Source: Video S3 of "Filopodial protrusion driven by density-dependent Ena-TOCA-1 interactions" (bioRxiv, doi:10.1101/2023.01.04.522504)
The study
The authors examine TOCA-1, a membrane adaptor protein with an F-BAR domain and an SH3 domain, and its relation to the actin filament elongator Ena in filopodia. They use biochemistry and live imaging of axonal growth cones of Xenopus retinal ganglion cells, grown out from embryonic eye explants on laminin-coated glass.

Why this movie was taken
It is part of the tests of which domain of TOCA-1 determines its localisation. The growth cone expresses TOCA-1 with a point mutation in the SH3 domain (W517K, known to abolish binding to N-WASP), tagged with mNeonGreen (green), and the membrane marker GAP43-RFP (magenta); overlap looks white. RNA for the mutant was injected into 4-cell embryos. Single panel, two colours imaged simultaneously on a TIRF microscope with HILO illumination. The printed clock runs from 0 to 182 s over 121 frames, about 1.5 s apart. Scale bar 10 µm.

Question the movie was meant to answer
Where in the growth cone and its filopodia is the SH3-mutant TOCA-1 found, and does its distribution change over time as the membrane moves?

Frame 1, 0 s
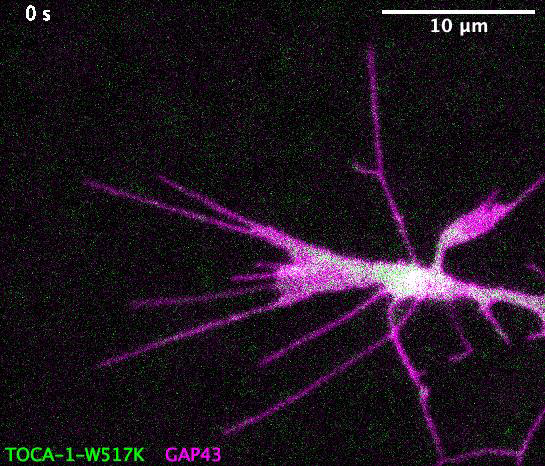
This is the tip of a retinal ganglion cell axon, a growth cone that explores laminin with filopodia, thin membrane tubes filled with bundled actin. Filaments elongate at filopodial tips, helped by Ena, while retrograde flow and disassembly remove actin; the balance sets whether each filopodium extends or retracts. TOCA-1 could link membrane to this machinery: its F-BAR domain binds and curves lipid bilayers, and its SH3 domain recruits partners such as N-WASP, which activates Arp2/3. The W517K mutation abolishes N-WASP binding and may weaken other SH3 interactions, so the experiment asks whether TOCA-1 can still find its usual sites with a defective SH3 domain.

At the start, the growth cone has a narrow body, a small fan of lamella at its front, a flattened side lobe, and many long filopodia, some of them branched or kinked. GAP43 outlines all of these membranes. TOCA-1-W517K is strongest in the thick central body and continues into the axon shaft and the neck of the side lobe, but falls off toward the leading margin and is faint in filopodia, with no obvious tip enrichment. One exception is a small swelling on the long process below the body, where it is about four times higher relative to GAP43 than along the rest of that shaft. This probably reflects a largely cytosolic pool, since thicker regions hold more cytoplasm per membrane; one frame cannot exclude weak or brief membrane recruitment.

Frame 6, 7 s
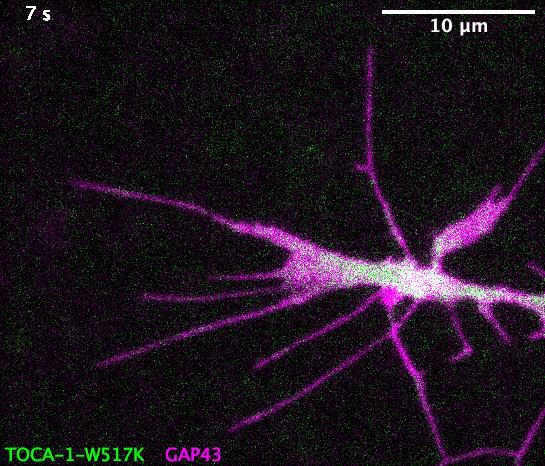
The growth cone is rearranging its filopodia within seconds, and TOCA-1-W517K shows no matching recruitment. The two long filopodia sharing a root at the front come together within about 3 s and then look like one process, whose bend relaxes as its tip advances slightly. So fast a merger suggests lateral swinging and zippering, probably by adhesion between their membranes, rather than new growth; they may only be lying side by side.

Elsewhere, a short filopodium on the front lamella lengthens by roughly 1.5 µm while its neighbour below shortens, and the side twig on the upright filopodium also shortens, so each filopodium appears to set its own balance of actin assembly and removal. At the base of the lower filopodia, a GAP43-rich patch appears by 6–7 s, perhaps a small ruffle or folded membrane. TOCA-1-W517K is not visibly enriched there or at the lengthening tip and remains mainly in the thick body, which supports a largely cytosolic pool.

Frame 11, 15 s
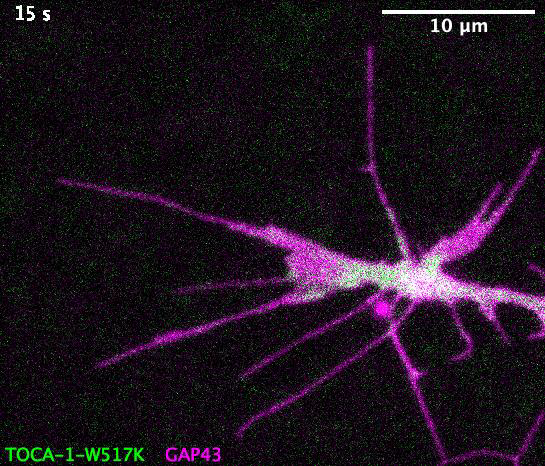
The growth cone is bundling filopodia again and drawing its side lobe back toward the body. One front filopodium swings down onto its longer lower neighbour, bows by 13 s, and is indistinguishable from it by 15 s, leaving a thicker stretch that fits the zippering proposed earlier. The filopodium above it extends steadily by about 2 µm in 7.5 s, so actin assembly at its tip probably outpaces retrograde flow, yet TOCA-1-W517K does not mark that tip.

In the side lobe, the notch between two distal filopodia deepens while the neck shortens and broadens, probably as lamellar actin contracts. TOCA-1-W517K becomes prominent in the broadened neck and falls by about a quarter relative to GAP43 in the flat web, as expected if contraction drives cytoplasm out of the web. It also appears as brief beads along the lower shaft of the upright filopodium at 13-15 s. Thicker cytoplasm could explain both; weak membrane binding remains possible. The swelling below the body, still holding TOCA-1-W517K, has moved about 1 µm toward the body since the start, probably carried by retrograde flow.

The earlier GAP43 patch vanishes by 9 s, reappears at 13 s, and is a round body beside the margin by 15 s. It contains almost no TOCA-1-W517K, less even than the thin shafts, so a vesicle is likelier than a ruffle or a cytoplasm-filled bleb.

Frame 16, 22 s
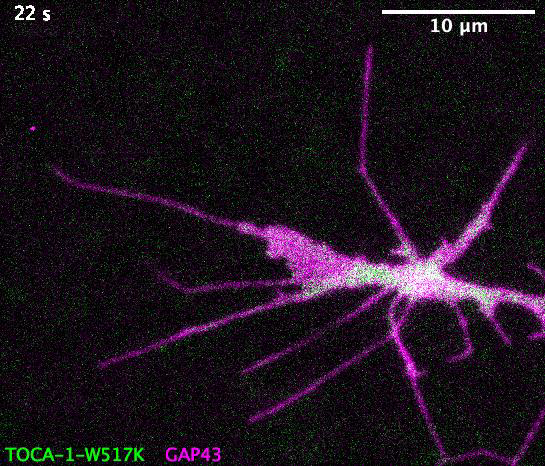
The side lobe collapses from a flat web into a narrow process. Its membrane narrows steadily, and its two distal filopodia, still separate at 21 s, appear as one by 22 s, probably because the actin network between them contracts or disassembles and they zip together. TOCA-1-W517K rises by more than half relative to GAP43 along this narrowing shaft between 18 and 22 s, but not at its tip. Part of that rise is GAP43 falling as the flat membrane disappears, while TOCA-1-W517K itself gains only about a third. Cytoplasm held in a more rounded process could explain this, though F-BAR binding to the newly curved membrane remains possible.

The front lamella instead spreads about 1 µm along the base of the uppermost filopodium, behind a ragged edge. TOCA-1-W517K stays weak there, so local protrusion does not visibly recruit it.

The middle front filopodium lengthens by roughly 1 µm and its tip bends, while a lower one loses its hooked tip and shortens by about the same amount; neither tip shows enrichment. The round GAP43-rich body is gone by 16 s, leaving a brief diffuse patch, consistent with a mobile vesicle leaving the illuminated layer.

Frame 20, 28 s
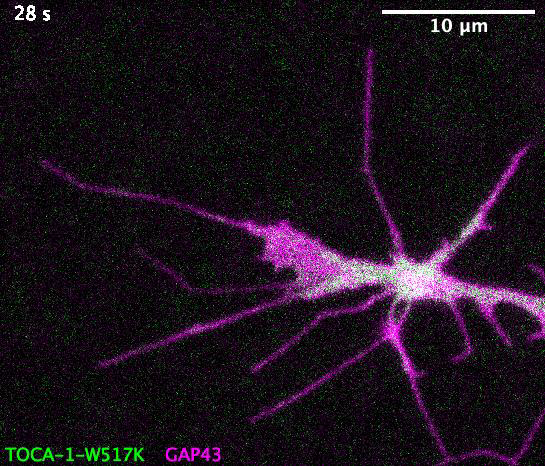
The growth cone keeps remodelling its filopodia individually while TOCA-1-W517K moves forward with the thick cytoplasm. TOCA-1-W517K signal, concentrated in the neck behind the front lamella until about 24 s, spreads into the lamella's rear and lower edge by 28 s; the thin leading part stays GAP43-dominated. Cytoplasm flowing or thickening into the lamella probably explains this, although weak membrane binding cannot be excluded.

On the process below the body, the swelling seen from the start has slid rearward and brightens sharply with TOCA-1-W517K at about 27 s, to roughly twice the shaft's level relative to GAP43. It has moved at about 5 µm/min, a plausible retrograde-flow speed, so it is probably a pocket of cytoplasm or curved membrane carried by the actin bundle. A GAP43-rich patch flashes at that process's fork at 28 s without matching TOCA-1-W517K, probably the same mobile body as before.

A straight lower filopodium bows from about 24 s and has a sharp kink by 28 s. Its tip draws back only about 0.7 µm and its contour length barely falls, so its actin bundle probably buckled under compression or a sideways pull. The uppermost front filopodium extends by nearly 1 µm and the middle one by roughly 2 µm, without visible TOCA-1-W517K at either tip. The collapsed side process narrows further but retains TOCA-1-W517K along its shaft.

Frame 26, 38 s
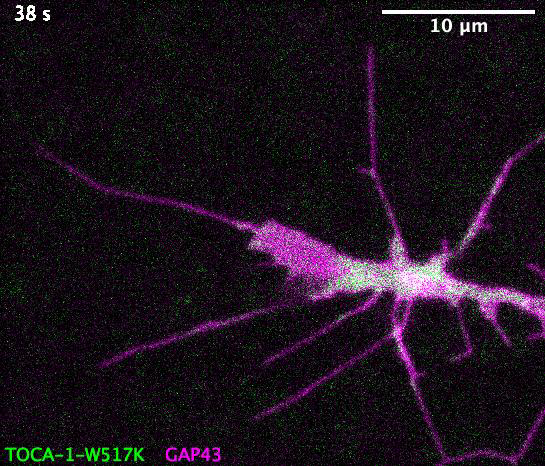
The growth cone pulls in slack filopodia and reshapes its cytoplasm, and TOCA-1-W517K follows the thicker parts. The kinked lower filopodium straightens by about 34 s, while its tip withdraws less than 1 µm and its contour shortens by about 1.5 µm. That fits the buckling proposed earlier, with retrograde pulling then taking up the slack.

The faint middle front filopodium vanishes by 30 s. About 10 µm in 1.5 s is too fast for ordinary retraction, so it probably lifted out of the illuminated layer. A notch opens in the lamella near its base, then thins to a diffuse veil, while the leading edge advances by up to 1 µm, still GAP43-dominated.

The upright filopodium's base widens into a wedge that fills with TOCA-1-W517K, whereas its new side twig shows no enrichment. The collapsed side process thins sharply at its root, yet TOCA-1-W517K persists along its outer shaft, perhaps as trapped cytoplasm or membrane-bound protein.

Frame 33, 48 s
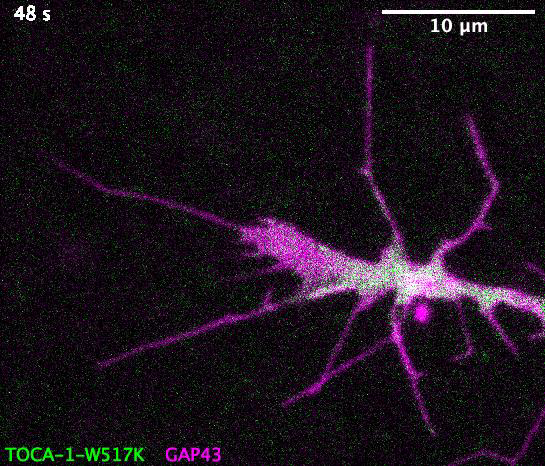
The growth cone releases several tension-bearing processes, and TOCA-1-W517K fails to persist where it looked retained. In the collapsed side process its total has halved by about 39-42 s compared with 32 s, before the root is rebuilt, while the visible membrane area hardly changes. The process regains a thick, TOCA-1-W517K-filled root by 47 s, while its tip comes into view and swings toward the upright filopodium, putting a sharp bend in the shaft by 48 s. It probably lost a distal attachment and recoiled. The earlier TOCA-1-W517K signal was thus more likely mobile cytoplasm than stably bound protein.

The long process below the body separates from the process it met at its tip by 39 s and shortens by just over 1 µm. Two lower front filopodia meet by 45 s after one swings sideways, again suggesting adhesion, and their shared tip draws back.

The lamella's lower edge breaks into fine projections, and a twig appears on the long filopodium below; neither visibly recruits TOCA-1-W517K.

The round GAP43-rich body is at the fork below the body at 41 s and lies clear of the visible membrane at 42 s; it is gone by 44 s and returns, again clear of the membrane, by 48 s. It has almost no TOCA-1-W517K, favouring a vesicle moving through the illuminated layer.

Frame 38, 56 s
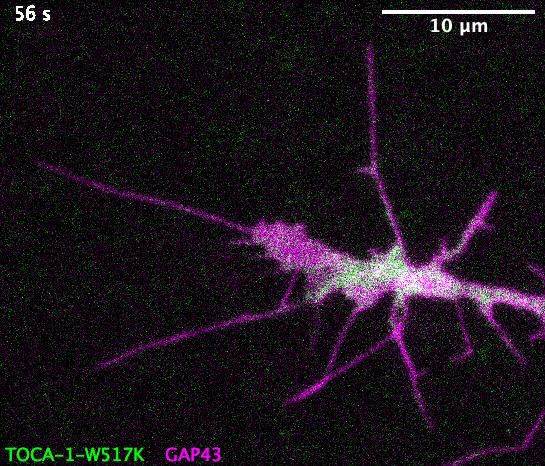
The growth cone's side process folds back on itself, and its front lamella contracts, with TOCA-1-W517K following the cytoplasm. The process's distal segment, nearly 5 µm long, swings around its bend to lie crosswise by 53 s. By 54 s it is no longer separate, and the shaft below is thicker. The segment probably lost its attachment and zipped onto its own shaft, which fits the recoil proposed earlier; lifting out of the illuminated layer is less likely. Both signals brighten in the doubled shaft, so this is not evidence of TOCA-1-W517K recruitment.

The lamella's leading edge withdraws by nearly 1 µm and most of its fine lower projections disappear, probably as retrograde flow outpaces assembly. The TOCA-1-W517K-rich root of the long lower filopodium thins and that signal draws back toward the body, while the filopodium's twig now bridges to the lamella. A faint new filopodium emerges beside that root by 56 s.

The upright filopodium's twig lengthens, and TOCA-1-W517K begins to collect at its base from about 53 s, nearly doubling there while GAP43 rises only slightly. This is an early, weak local accumulation; its tip is not marked. The round GAP43-rich body moves toward the margin and fades by 51 s, again resembling a mobile vesicle.

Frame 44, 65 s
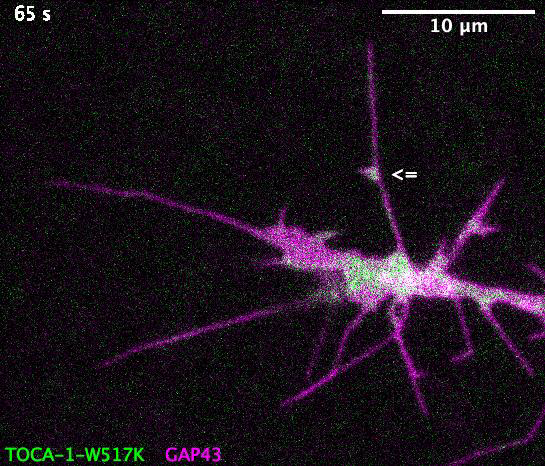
The upright filopodium is building a small web at the base of its side twig, and TOCA-1-W517K gathers there. The authors' arrow marks this site from 57 s; the web is broader by 60-62 s, and by 65 s is a wedge. TOCA-1-W517K at the junction is now about three times its level at 44-52 s, whereas GAP43 has risen only about 40%, so relative to membrane it is roughly twice as high as on the adjoining shaft. The rise that began at about 53 s is therefore a real local accumulation without a functional SH3 domain. F-BAR binding to curved membrane at the branch could explain it, but so could cytoplasm filling a thicker spot, because a membrane marker does not report volume.

The folded side process shows similar, more variable signal where its twig joins, while its tip extends about 1 µm without enrichment. The faint filopodium that emerged below the lamella also extends, by over 1 µm, with no TOCA-1-W517K at its tip.

The front lamella narrows and its leading edge withdraws nearly 1 µm, while two thin projections grow from its upper edge from about 60 s. The bridge to the lower filopodium merges into a fading veil, and TOCA-1-W517K there dims, probably as cytoplasm drains back or the membrane lifts.

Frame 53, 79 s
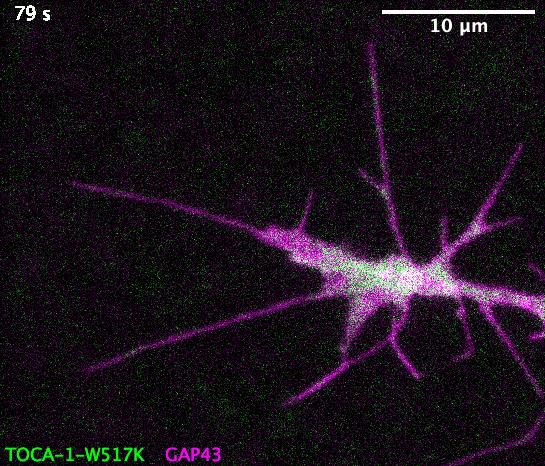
The web on the upright filopodium resolves into a slender twig, but TOCA-1-W517K stays concentrated at its junction. Relative to GAP43 the junction remains nearly twice the shaft's level at 76-79 s, although the amount has fallen by about a third from its peak and GAP43 there has returned to its earlier level. The accumulation therefore outlasts the visible web and moves with the branch point. The twig roughly doubles in length while its tip barely moves and its base travels about 1.3 µm toward the body, about 6 µm/min. Retrograde actin flow probably carries the branch point rearward, with the tip held by adhesion or balanced assembly. Curvature binding and local thickness both remain possible.

The side process extends about 2.5 µm and its twig also lengthens. TOCA-1-W517K remains at their junction, not their tips. The long process below the body retracts by about 2.5 µm, and the round GAP43-rich body flashes beside it at 74 s, again without TOCA-1-W517K.

Also below the body, a GAP43-dominated web spreads from about 72 s and two filopodia draw together within it. By 79 s they form one tapered wedge containing TOCA-1-W517K, suggesting that cytoplasm follows the membrane in. The front lamella narrows as TOCA-1-W517K reaches farther into it, and its uppermost filopodium withdraws about 1.4 µm.

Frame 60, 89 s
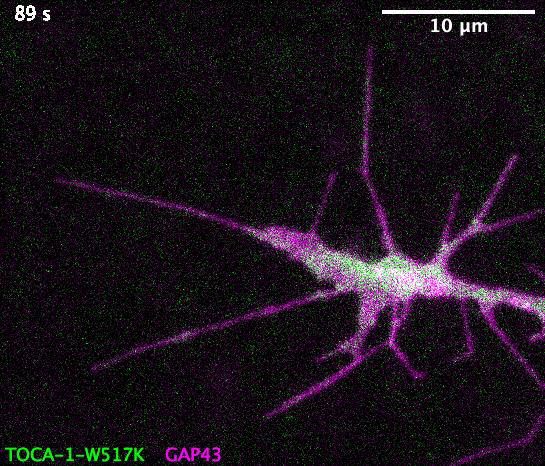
The growth cone zips the upright filopodium onto its own side twig, and TOCA-1-W517K does not persist at the former branch. As the junction slides toward the body through 85 s its TOCA-1-W517K weakens, though it is still above the shaft. By 86 s the shaft has swung across, leaving one process with a kink where the twig's tip had been. This supports the earlier idea that adhesion held that tip while the branch base moved. No enrichment marks the new kink, so bending alone does not visibly recruit the mutant.

The wedge below the body puts out a new forked projection by 85 s. TOCA-1-W517K rises in the wedge and extends into its distal web, again most simply as cytoplasm following membrane, though weak F-BAR binding remains possible.

Two short filopodia, on the front lamella and beside the side process, each lengthen by 1-1.5 µm, and the uppermost front filopodium by about 1 µm, without tip enrichment. The side process withdraws nearly 1 µm as its twig extends. A swelling with both markers becomes clear on the long lower filopodium by 86-88 s and creeps toward the body, like the one below the body earlier; TOCA-1-W517K there is higher relative to GAP43 than on the neighbouring shaft, probably because the swelling holds cytoplasm.

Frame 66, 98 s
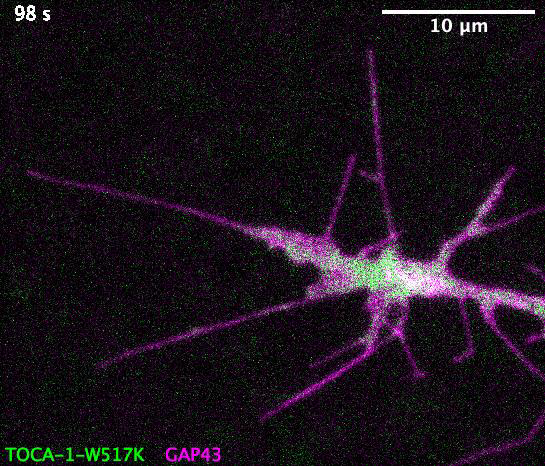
The growth cone pulls the upright filopodium straight but leaves its old kink pinned. As the shaft swings about 1 µm away, a short stub appears by 91-92 s, and its tip stays close to the former kink. This looks like a membrane tether drawn from a persistent adhesion, supporting the earlier adhesion idea. TOCA-1-W517K flickers weakly at the stub's base at 91-92 s but does not build up.

Nearer the base, a thin bridge links this filopodium to the body by 92 s, then slides about 1 µm toward the body, probably with retrograde flow. TOCA-1-W517K fills the widening root rather than the bridge, again following thicker cytoplasm. The swelling on the long lower filopodium keeps moving the same way with its TOCA-1-W517K.

The side process's short filopodium disappears between 94 and 95 s, too fast for ordinary retraction, so it probably zipped onto the neighbouring shaft or lifted away. Both markers then strengthen in the distal shaft as its tip withdraws slightly.

The uppermost front filopodium extends about 2 µm without tip enrichment. A web spreads at the long lower filopodium's root, while the wedge below narrows and loses TOCA-1-W517K, consistent with a mobile pool.

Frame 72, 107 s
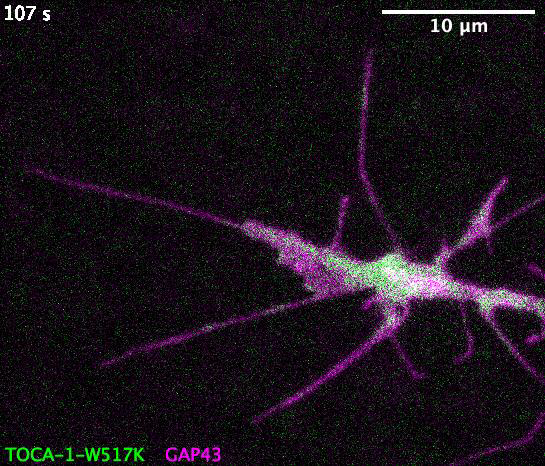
The growth cone catches the upright filopodium on its old adhesion again, and TOCA-1-W517K is not visibly enriched at the renewed bend. The stub's tip stays put through 106 s while its base slides about 0.5 µm toward the body. By 107 s the shaft has swung across about 1 µm, and its kink sits where that tip was. This repeats the 79-86 s sequence and strengthens the case for a pinned tether that later zips up.

The side process, meanwhile, fills its fork with a broadening web from about 98 s. TOCA-1-W517K there rises to roughly one and a half times its earlier level while GAP43 hardly changes, so this second branch also accumulates the mutant as it swells, probably as cytoplasm enters.

In the step to 107 s the short filopodium on the front lamella, which had been extending slightly, loses over 3 µm. Ordinary retraction is too slow for that, so it probably detached and recoiled, or its distal part lifted away.

A notch opens in the lamella's lower edge by 101 s and refills by 107 s with thin, GAP43-dominated membrane, so this protrusion also lacks clear recruitment. Below the body, one filopodium disappears by 100 s, probably by zippering or lifting, and the branch point draws back. TOCA-1-W517K is visible in the thickened junction there, again consistent with cytoplasm.

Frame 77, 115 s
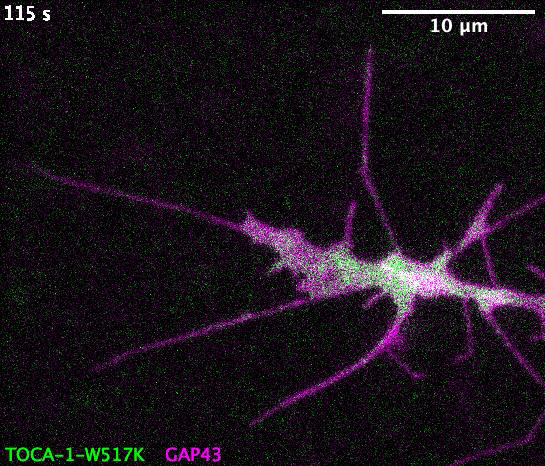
The growth cone is fusing two filopodial roots and driving out a long twig, and TOCA-1-W517K again enters the thick root but does not visibly mark the growing tip. Below the body, the gap between the two strands closes by 110-112 s, probably as they zip together, leaving one smoothly curved root filled with TOCA-1-W517K. At 115 s a diffuse GAP43-rich patch without matching TOCA-1-W517K appears in the crook farther out, in the region where the mobile round body has shown itself before, so it is probably that body returning rather than a new web.

The side process's twig extends steadily by about 2 µm, roughly 15 µm/min, and reaches the axon shaft by 115 s. Actin assembly at its tip probably drives this; overlap cannot prove contact.

TOCA-1-W517K spreads more evenly through the front lamella by 112 s, probably as cytoplasm thickens there. Fine projections then form at the lamella's margin without clear enrichment. The short filopodium's base moves nearly 1 µm rearward and widens into a TOCA-1-W517K-containing wedge, while the upright filopodium's kink stays pinned.

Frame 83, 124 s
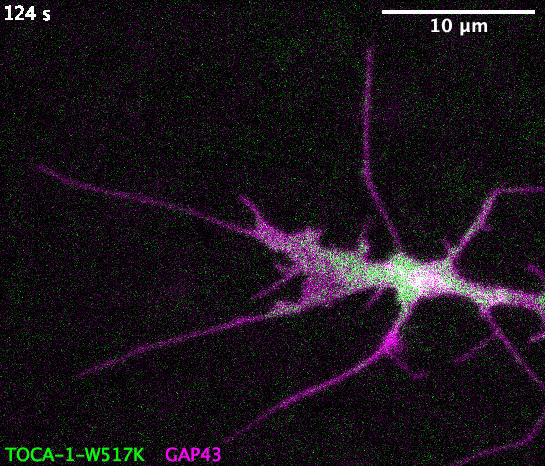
The growth cone zips filopodia together in sudden steps, and TOCA-1-W517K does not stay at the junctions they leave. Between 118 and 120 s, the side process's outer filopodium swings onto its sister branch, moving the bend to that branch's former tip; the downward twig shrinks to a bump. TOCA-1-W517K, previously highest at the fork, becomes spread along the joined shaft. By 124 s, a hooked filopodium under the axon springs from a neighbouring filopodium, its tip barely moved. Both events fit the pinned-tip zippering proposed earlier.

The lowest long filopodium extends about 2 µm (roughly 13 µm/min) without tip enrichment, while the short filopodium on the lamella's upper edge withdraws by over 1 µm. As the leading edge withdraws about 1 µm it leaves a longer spike, and a thin projection grows below; TOCA-1-W517K instead enters the wedge at the long lower filopodium's root, probably with cytoplasm.

The GAP43-rich body below the growth cone body rounds up at 116 s, is absent at 118 s, and returns round or blurred several times by 124 s, without visible TOCA-1-W517K. Such rapid coming and going fits a small vesicle moving in and out of the illuminated layer.

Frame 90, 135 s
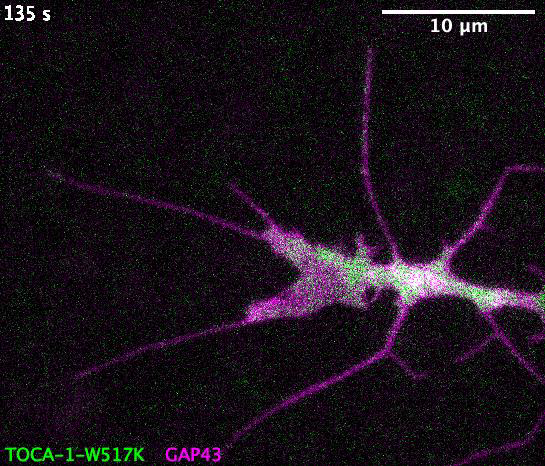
The growth cone divides its front lamella into two thickening arms, and TOCA-1-W517K moves into them behind the advancing membrane. The wedge at the long lower filopodium's root extends about 1 µm along it, while the spike above fades between 130 and 135 s, probably absorbed by the wedge or zipped onto it. By 133-135 s the wedge's leading end is GAP43-dominated and TOCA-1-W517K lags behind, again suggesting cytoplasm that follows protrusion. The upper arm's short filopodium extends about 1 µm without tip enrichment.

A small spike on the lamella's upper edge carries TOCA-1-W517K along its length at 130-132 s, then shortens; thick cytoplasm or weak, brief membrane binding could explain this.

The root of the process below the body narrows and loses TOCA-1-W517K, consistent with a mobile pool. The side process's outer segment swings away by 130 s, and its bend jumps outward by 133 s, another stepwise rearrangement without enrichment. The upright filopodium's kink softens into a curve, so its lateral anchor may be weakening.

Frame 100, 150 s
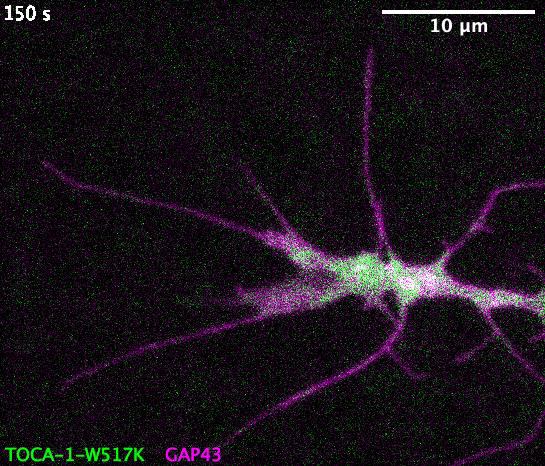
The growth cone splits its front lamella further and lashes the upright filopodium to it, while TOCA-1-W517K gathers in the thick hub behind the split. The cleft between the arms deepens by about 2 µm. The lower arm spreads into a faint GAP43-dominated veil as the hub's TOCA-1-W517K signal strengthens. GAP43 in the hub does not fall over these seconds, so this is a net gain and not just loss of the membrane signal, probably because lamellar contraction concentrates cytoplasm there.

The spike on the lamella's upper edge touches the upright filopodium by 138 s. The joined stretch then lengthens and thickens, probably by zippering, and the root shifts toward the lamella. GAP43 brightens along this doubled shaft without matching TOCA-1-W517K enrichment. A projection from the lower edge likewise bridges to the process below the body by 145 s, and that root bows outward. The round GAP43-rich body flashes once at 138 s, clear of the visible membrane and again without TOCA-1-W517K.

The upper arm's short filopodium lengthens about 2 µm without tip enrichment. Its base slides rearward at roughly 5-6 µm/min, close to the earlier branch-point speed, again suggesting retrograde flow beneath a growing tip.

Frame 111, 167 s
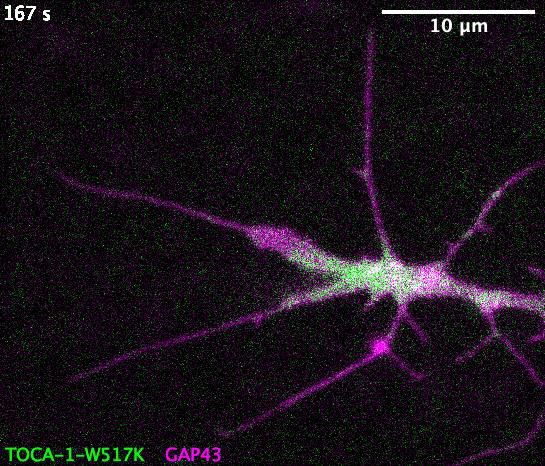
The growth cone collapses the lower arm's veil and pushes the upper arm forward, and TOCA-1-W517K again tracks thickness. From about 156 s the veil withdraws, leaving a narrow shaft by 164 s in which TOCA-1-W517K rises relative to GAP43, as in the earlier side-lobe collapse. The rise is relative: both signals fall in the arm, but GAP43 by over a third and TOCA-1-W517K by only about a sixth, as expected when flat membrane is lost and a rounder, cytoplasm-rich shaft stays. Curvature binding remains possible. The upper arm advances nearly 1 µm and its GAP43-dominated front broadens, with TOCA-1-W517K lagging behind. Its short filopodium is gone by 153 s, too fast for ordinary retraction.

The GAP43-rich body reappears at the branch below the body by 155 s, lies stretched along the twig at 159-161 s, then vanishes and returns by 167 s, still without matching TOCA-1-W517K. This favours a mobile vesicle.

A new twig at that process's root grows to about 2.5 µm, and the upright filopodium extends over 1 µm, both without tip enrichment. A spur at the latter's bend suggests its anchor persists; TOCA-1-W517K brightens on it only briefly, at 165 s. At the side process's bend, both markers brighten in spots as it straightens, so local thickening is likely.

